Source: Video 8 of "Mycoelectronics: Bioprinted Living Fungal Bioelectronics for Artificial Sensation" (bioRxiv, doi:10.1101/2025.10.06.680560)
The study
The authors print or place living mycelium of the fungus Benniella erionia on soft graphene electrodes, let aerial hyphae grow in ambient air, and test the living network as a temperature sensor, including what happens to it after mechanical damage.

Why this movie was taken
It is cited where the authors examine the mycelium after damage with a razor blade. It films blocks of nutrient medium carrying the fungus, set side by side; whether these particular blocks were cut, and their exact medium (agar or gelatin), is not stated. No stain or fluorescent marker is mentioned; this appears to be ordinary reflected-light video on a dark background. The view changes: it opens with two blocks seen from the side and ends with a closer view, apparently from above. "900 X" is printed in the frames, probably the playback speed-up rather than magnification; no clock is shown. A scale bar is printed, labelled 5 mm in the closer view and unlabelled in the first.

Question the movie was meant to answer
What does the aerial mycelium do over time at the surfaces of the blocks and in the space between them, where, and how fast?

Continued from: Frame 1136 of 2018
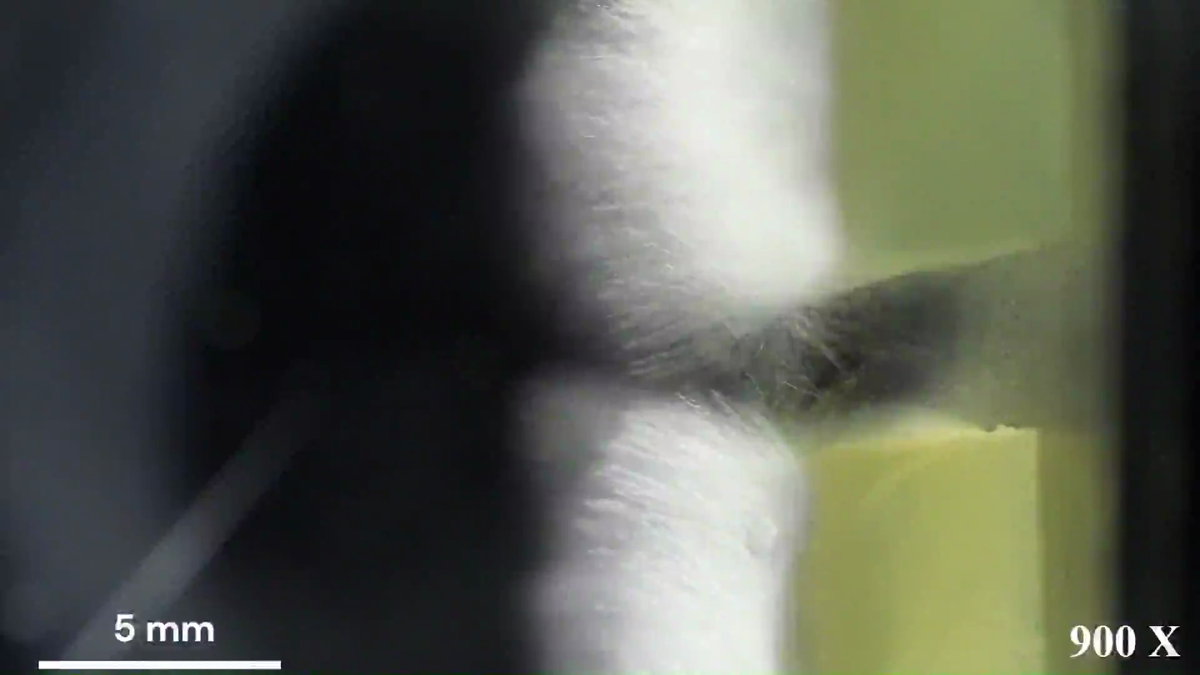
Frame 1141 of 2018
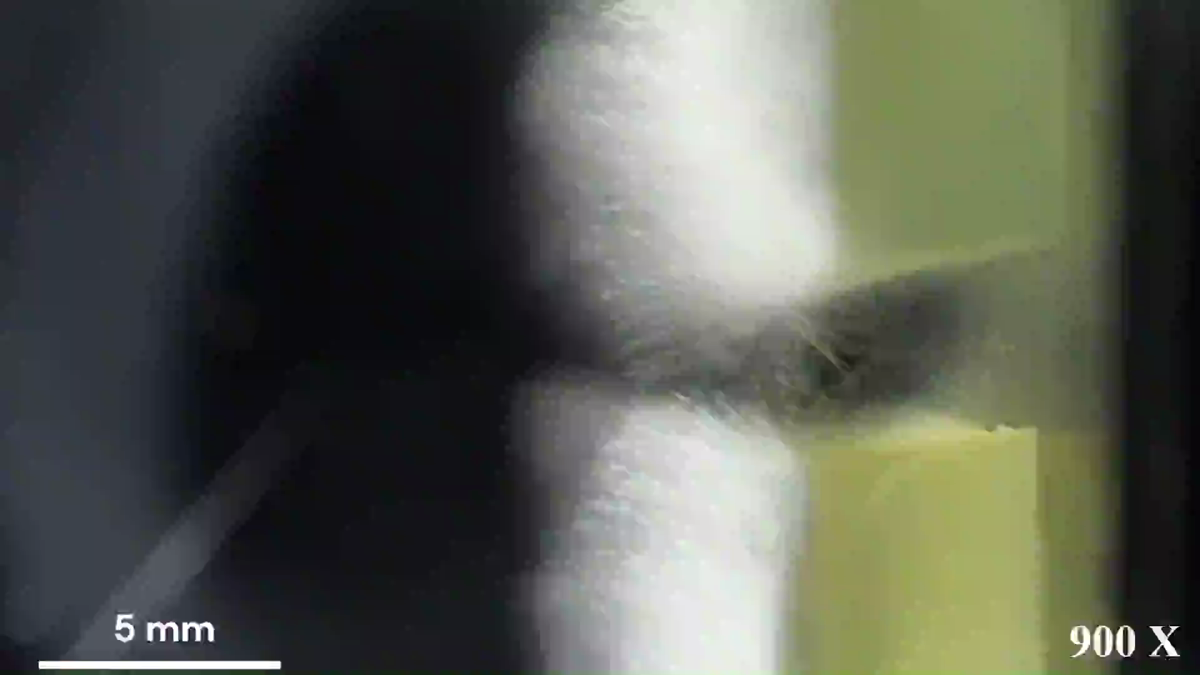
Both networks are probably still extending, but this interval is too short to show it. Five frames amount to about 2.5 minutes if 900 X and 30 frames per second hold, and at the recent 1.0–1.2 mm per hour the hyphal tips would add only about 0.05 mm, less than the blur at the felt's edge. The outer fronts and the narrow space between the fringes accordingly keep their positions.

Many fine fibres in the gap, and the bead on the lower felt, seem to fade, but the whole picture has become blockier at once, so this is compression and not hyphal collapse or absorption of the bead. The clearest strands, slanting from the upper felt's corner toward the lower block, hold their place and direction, so the aerial hyphae remain stiff. Whether fibres from the two felts touch is no clearer than before, and fusion remains unproven.

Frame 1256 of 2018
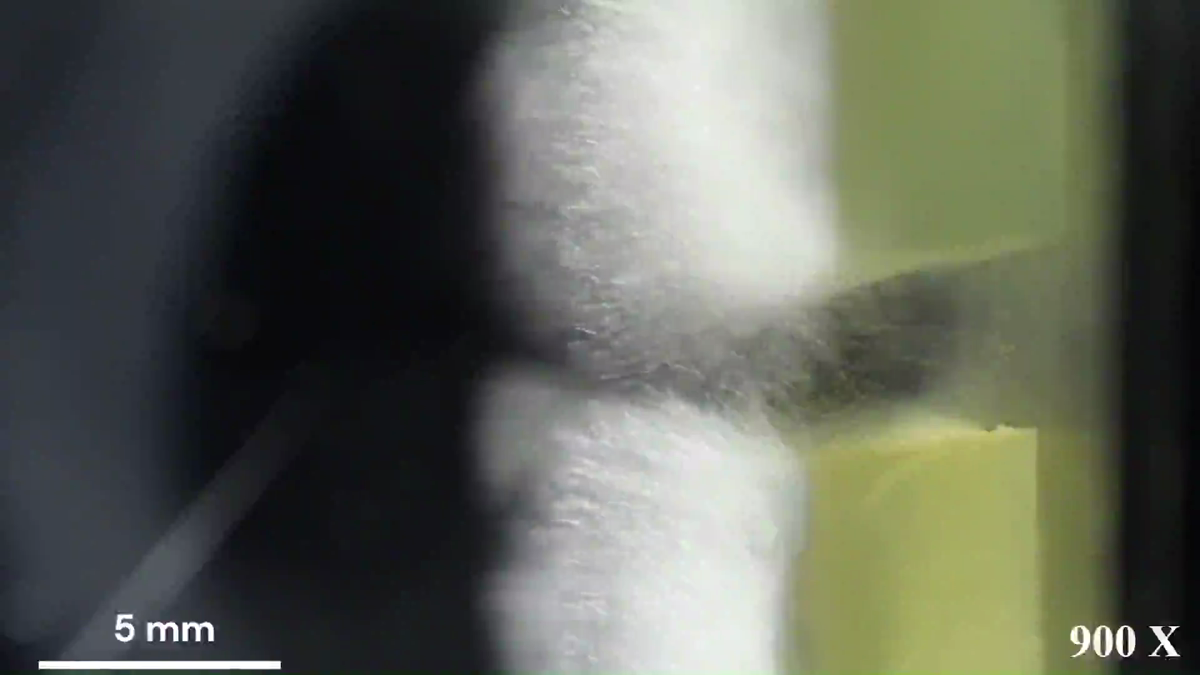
The two networks now interleave across the outer part of the gap, where the upper felt's fringe has become a continuous mesh of fine hyphae reaching the lower felt's corner. A thin dark seam persists only near the outer fronts. The mesh whitens gradually rather than in a jump, as expected if new tips and branches keep adding hyphae. Overlap in depth still cannot be told from contact, and fusion is unproven.

The slanting strands that stood out at the upper felt's corner gradually stop being distinguishable. Newer hyphae probably veil them or have pushed them aside, though bending or collapse cannot be excluded.

Over about 58 minutes (900 X, 30 frames per second), the free surfaces advance roughly 0.7–0.9 mm, or 0.7–0.9 mm per hour. That is perhaps slightly slower than before, but the edges are too diffuse to establish a slowdown. A blurred lobe at the lower felt's outer corner also extends, probably at another depth.

A sparse haze with fine strands also fills deeper parts of the gap, up to nearly 2 mm past the felt toward the dish. Felt hyphae splaying at another depth could produce it, but emergence from the upper block's wall or a hidden edge cannot be excluded. The lower block's visible wall stays bare.

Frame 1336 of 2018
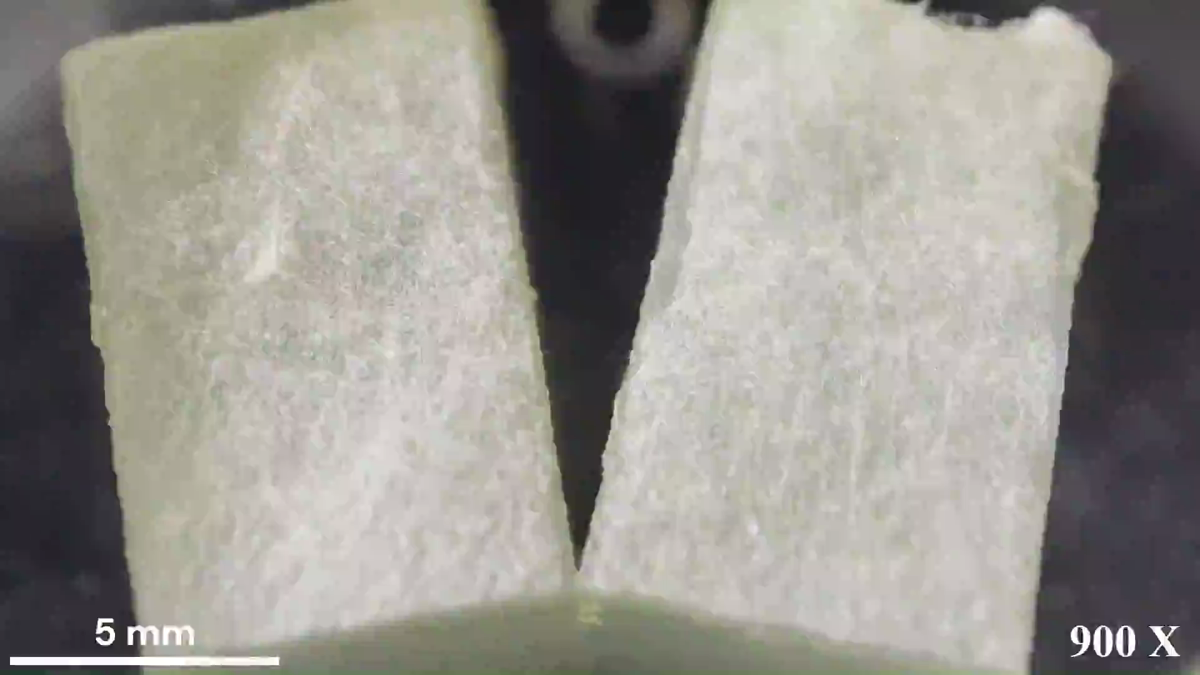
The fungus is at a fresh starting state in a new arrangement, titled "Gradient Spacing", so the loss of the deep felt and interleaved mesh is not collapse. Seen apparently from above, two blocks touch or nearly touch at one end and open to about 4 mm some 11 mm away. Felt covers most of both tops, but one block's outer corner and margin show medium through thinner mycelium, so colonisation was uneven. The gap-facing edges are sharp, as if cut, and no hyphae visibly cross.

This geometry turns gap width into a readout of reach. If hyphae simply extend at similar rates from both edges, bridging should spread from the narrow end like a closing zip, with equal fringes along each edge. Longer fringes where the blocks lie closer would suggest a local influence, such as trapped humidity or attraction, though this view alone could not separate them.

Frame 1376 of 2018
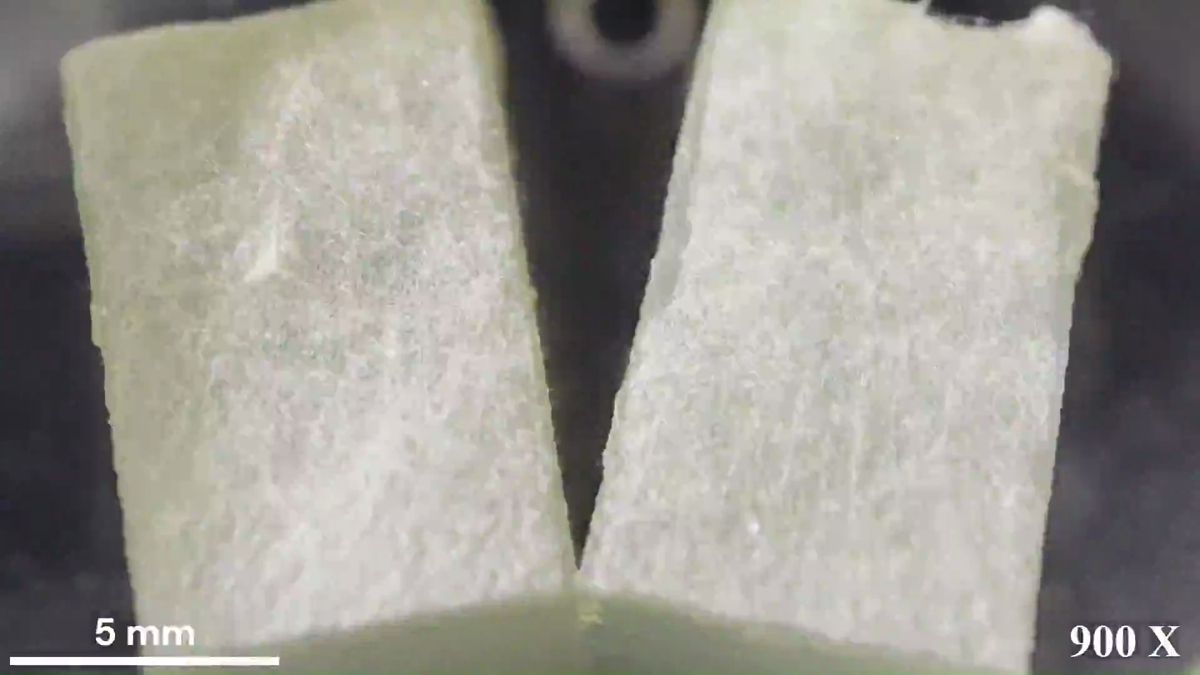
Both networks appear to be in a quiet phase again, the third time a sequence has opened this way. About 20 minutes passed if 900 X and 30 frames per second hold, and at the earlier 0.7–1.2 mm per hour a fringe should now stand roughly 0.2–0.4 mm beyond each block. The gap-facing and outer edges instead stay sharp and in place, and the closed end of the wedge has not advanced. Sparse hyphae below the resolution limit, or growth straight up toward the viewer, could still be missed, although the felt's texture also holds steady.

A repeated lag suggests that setting up the blocks, perhaps by cutting or disturbing the felt, briefly halts visible outgrowth while hyphae restore turgor and form new tips; that cause is a guess. The pause is the same at the narrow and wide ends, so a nearby neighbour has not visibly hastened restart. The thinly colonised corner has not filled in either.

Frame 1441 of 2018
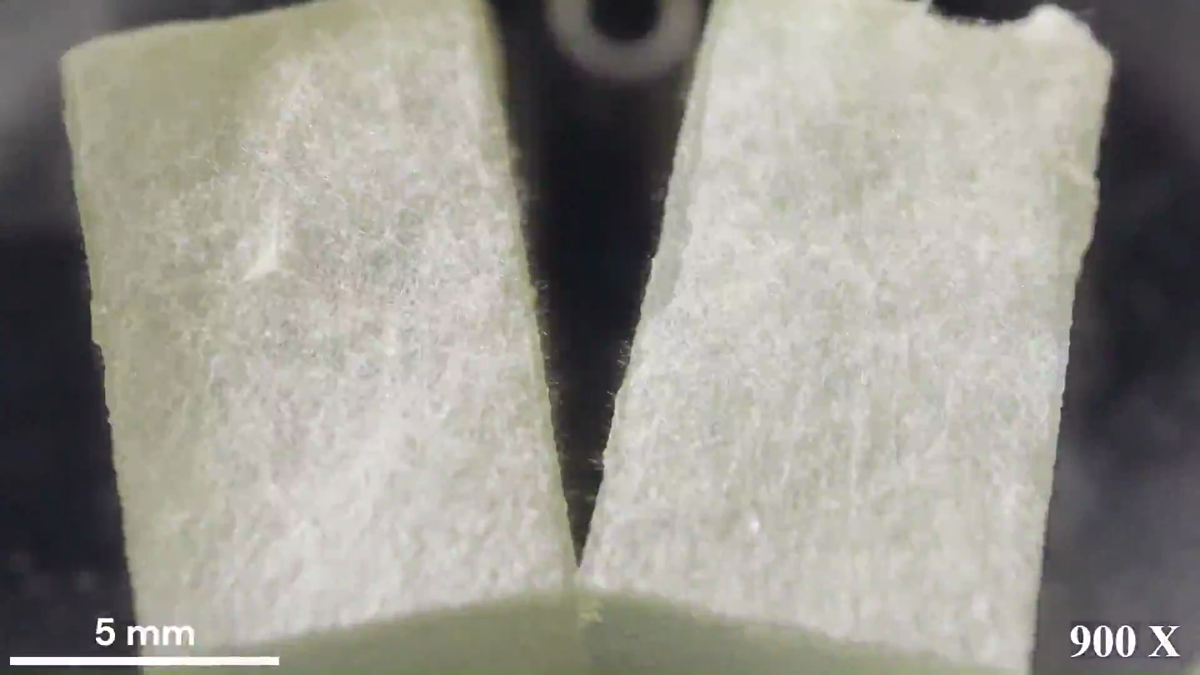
Both networks are leaving their quiet phase, putting the first aerial hyphae into the gap from scattered points rather than as an even front. The interval is about 32 minutes if 900 X and 30 frames per second hold. A tuft emerges first on one block where the gap is about 1.5 mm wide, roughly 11 minutes in. Tufts appear on the facing edge about 10 minutes later, and faint fibres then show nearer the narrow end. They reach about 0.2–0.3 mm, in line with earlier rates. The patchiness suggests that some spots along the edge held more intact hyphae or regained growing tips sooner.

The widest part of the gap and the outer edges show little or no fringe. That could mean moister air in the narrower gap favours emergence, or a neighbour's influence, but fine hyphae are also harder to see against the paler outer background. The wedge's closed end has not advanced and nothing bridges it, so zip-like closure has not begun.

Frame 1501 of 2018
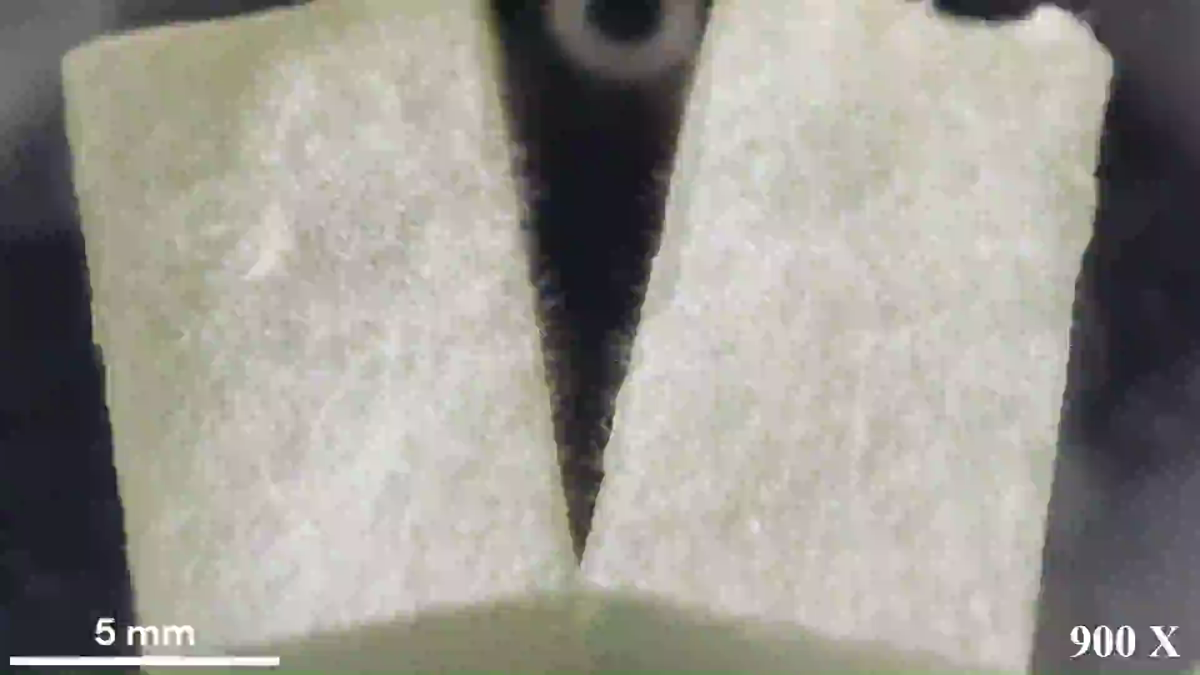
Both networks are now extending aerial hyphae into the gap while new outgrowth points appear along the facing edges. Over about 30 minutes (900 X, 30 frames per second), the most advanced tufts lengthen from roughly 0.2–0.3 mm to 0.4–0.5 mm, or about 0.4–0.6 mm per hour. That is at or below the earlier rates, as might be expected while tips are still few.

Fine hyphae splay out within each tuft, probably from several neighbouring tips or early branches. On one block, tufts become distinct where the gap is nearly 3 mm wide, so close proximity is not required for emergence, which weakens the earlier hint. The other block's clearest tuft sits where felt reaches the edge; farther out, a bare strip of medium or wall borders the gap and only short fuzz shows. Local felt supply may therefore matter more than the neighbour.

The wedge's closed end has not clearly advanced and no bridge is visible. The fringe's softening at the end is compression, not collapse.

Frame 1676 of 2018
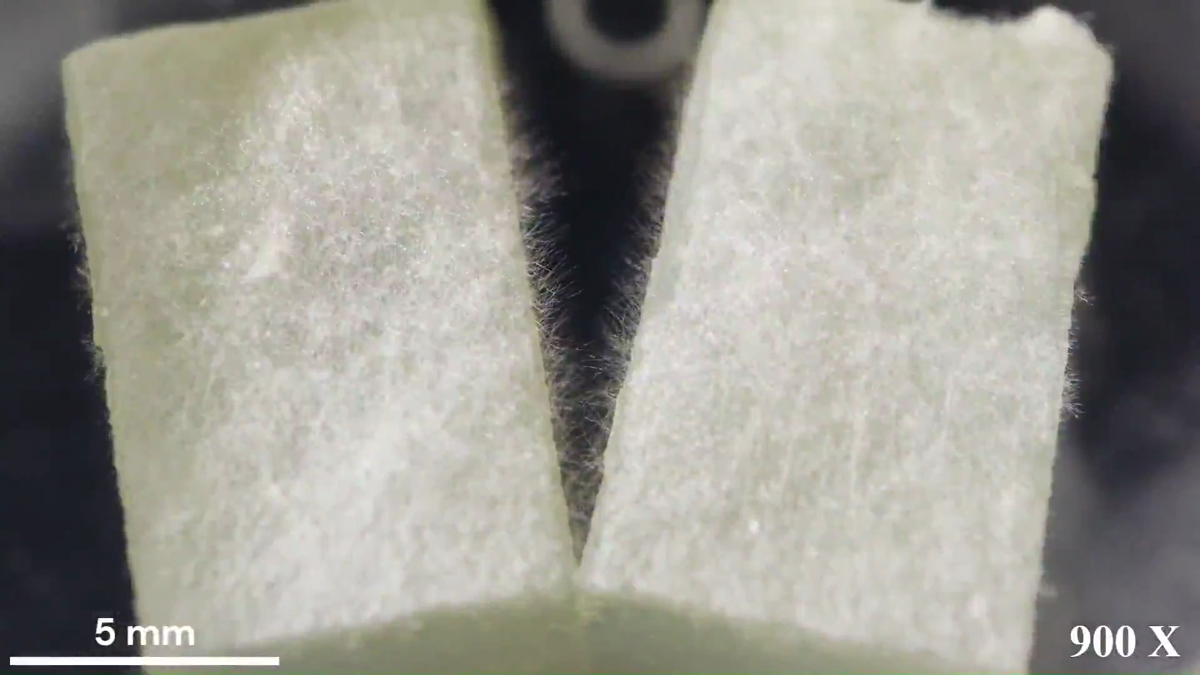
The two networks now cross the narrow part of the gap, and bridging spreads outward from the closed end, as the wedge geometry predicts if hyphae grow at similar rates from both edges. Opposing fibres first overlap where the blocks are closest; over about 87 minutes (900 X, 30 frames per second) a sparse mesh extends roughly 2 mm along the wedge, to where the gap is just over 1 mm wide. Overlap in depth could still pass for contact, and fusion is unproven.

The longest strands in the fringes reach about 0.7–0.9 mm. Both fringes lengthen throughout the interval, at roughly 0.2–0.3 mm per hour, and become denser at the same time, probably through branching and later tips. Some early filling-in only reflects sharper frames. Hyphae growing toward the viewer or bending could hide further extension.

On the well-colonised block's outer edge, short fibres are already emerging early in the interval, close to an hour after the first tufts in the gap. The other block's outer margin follows by about its middle. Both sets reach about 0.2–0.4 mm. That delay revives a possible gap effect, such as trapped humidity, because local felt supply alone does not easily explain it on the well-colonised block. Attraction remains untested.

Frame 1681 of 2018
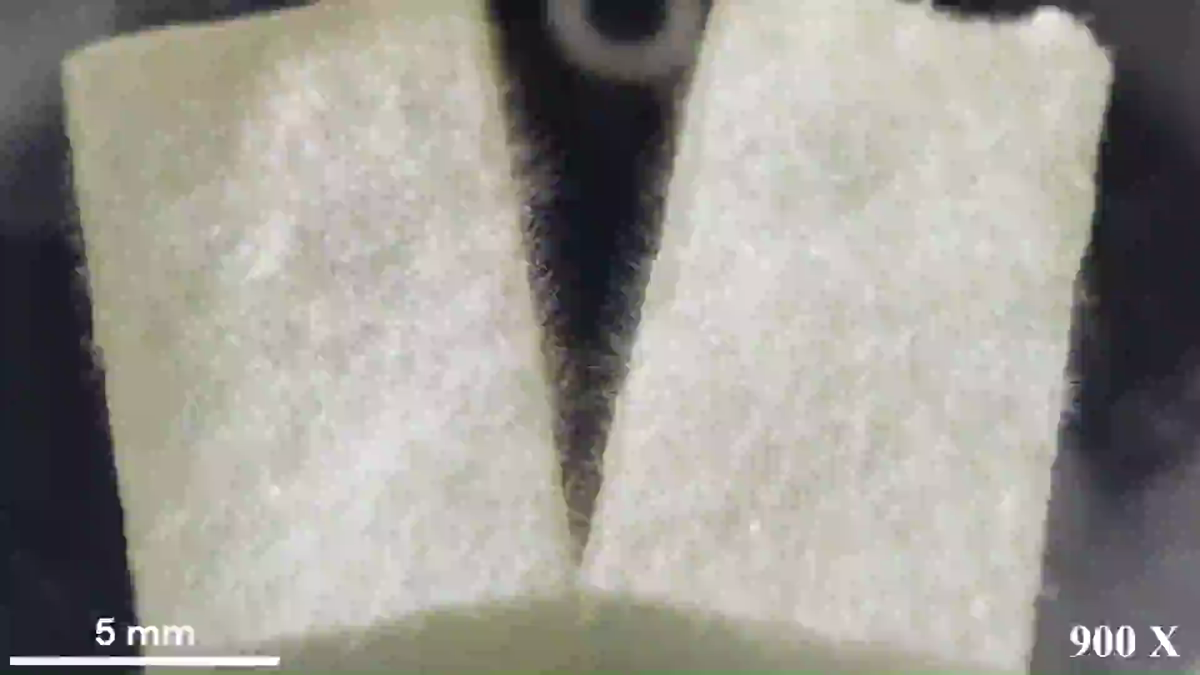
Both networks are probably still extending, but this interval is too short to show it. Five frames amount to about 2.5 minutes if 900 X and 30 frames per second hold, and even at 1.2 mm per hour, the fastest rate estimated so far, hyphal tips would add only about 0.05 mm. The fringes accordingly keep their reach, and the wedge's closed end does not advance.

The fine mesh across the narrow part of the gap and the tufts farther out seem to thin, but the felt on both tops loses its texture at the same moment, so this is compression and not collapse, drying or retraction of the aerial hyphae. A pale strand lying across the gap near the closed end stays in place, which suggests the crossing fibres remain supported. Whether opposing hyphae actually touch or have fused is no clearer than before.

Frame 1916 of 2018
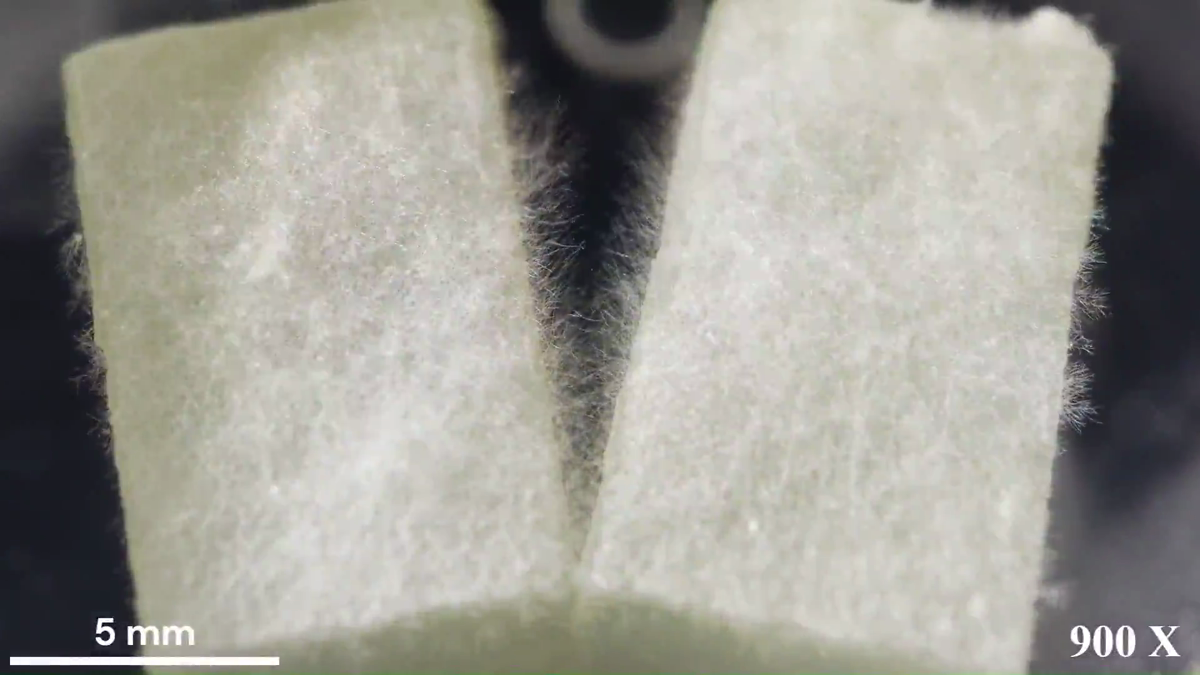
Both networks keep lengthening and filling their fringes, and bridging has moved up the wedge to where the gap is nearly 2 mm wide, some 2 mm farther from the closed end than before. Opposing fringes now reach roughly 1 mm each, about half that gap, so ordinary outgrowth from both edges explains the meeting without attraction. Contact and fusion remain unproven.

Over just under two hours (900 X, 30 frames per second), the gap fringes gain about 0.3–0.4 mm, or roughly 0.2 mm per hour, well below the pace in the side views. The gain is spread over the whole interval, with no tailing off: tips keep moving toward the midline while the mesh behind them thickens, probably through branching and later-emerging tips. Drier air, limited supply or growth toward the viewer could each explain the modest pace.

Tufts on the outer edges spread to more places and reach about 0.5–0.6 mm, a gain of about 0.2 mm. The gap fringes therefore seem to have both an earlier start and somewhat faster visible extension, although the denser mesh there makes its front easier to see. The thinly colonised corner remains nearly bare, consistent with local felt supplying most of the outgrowth.

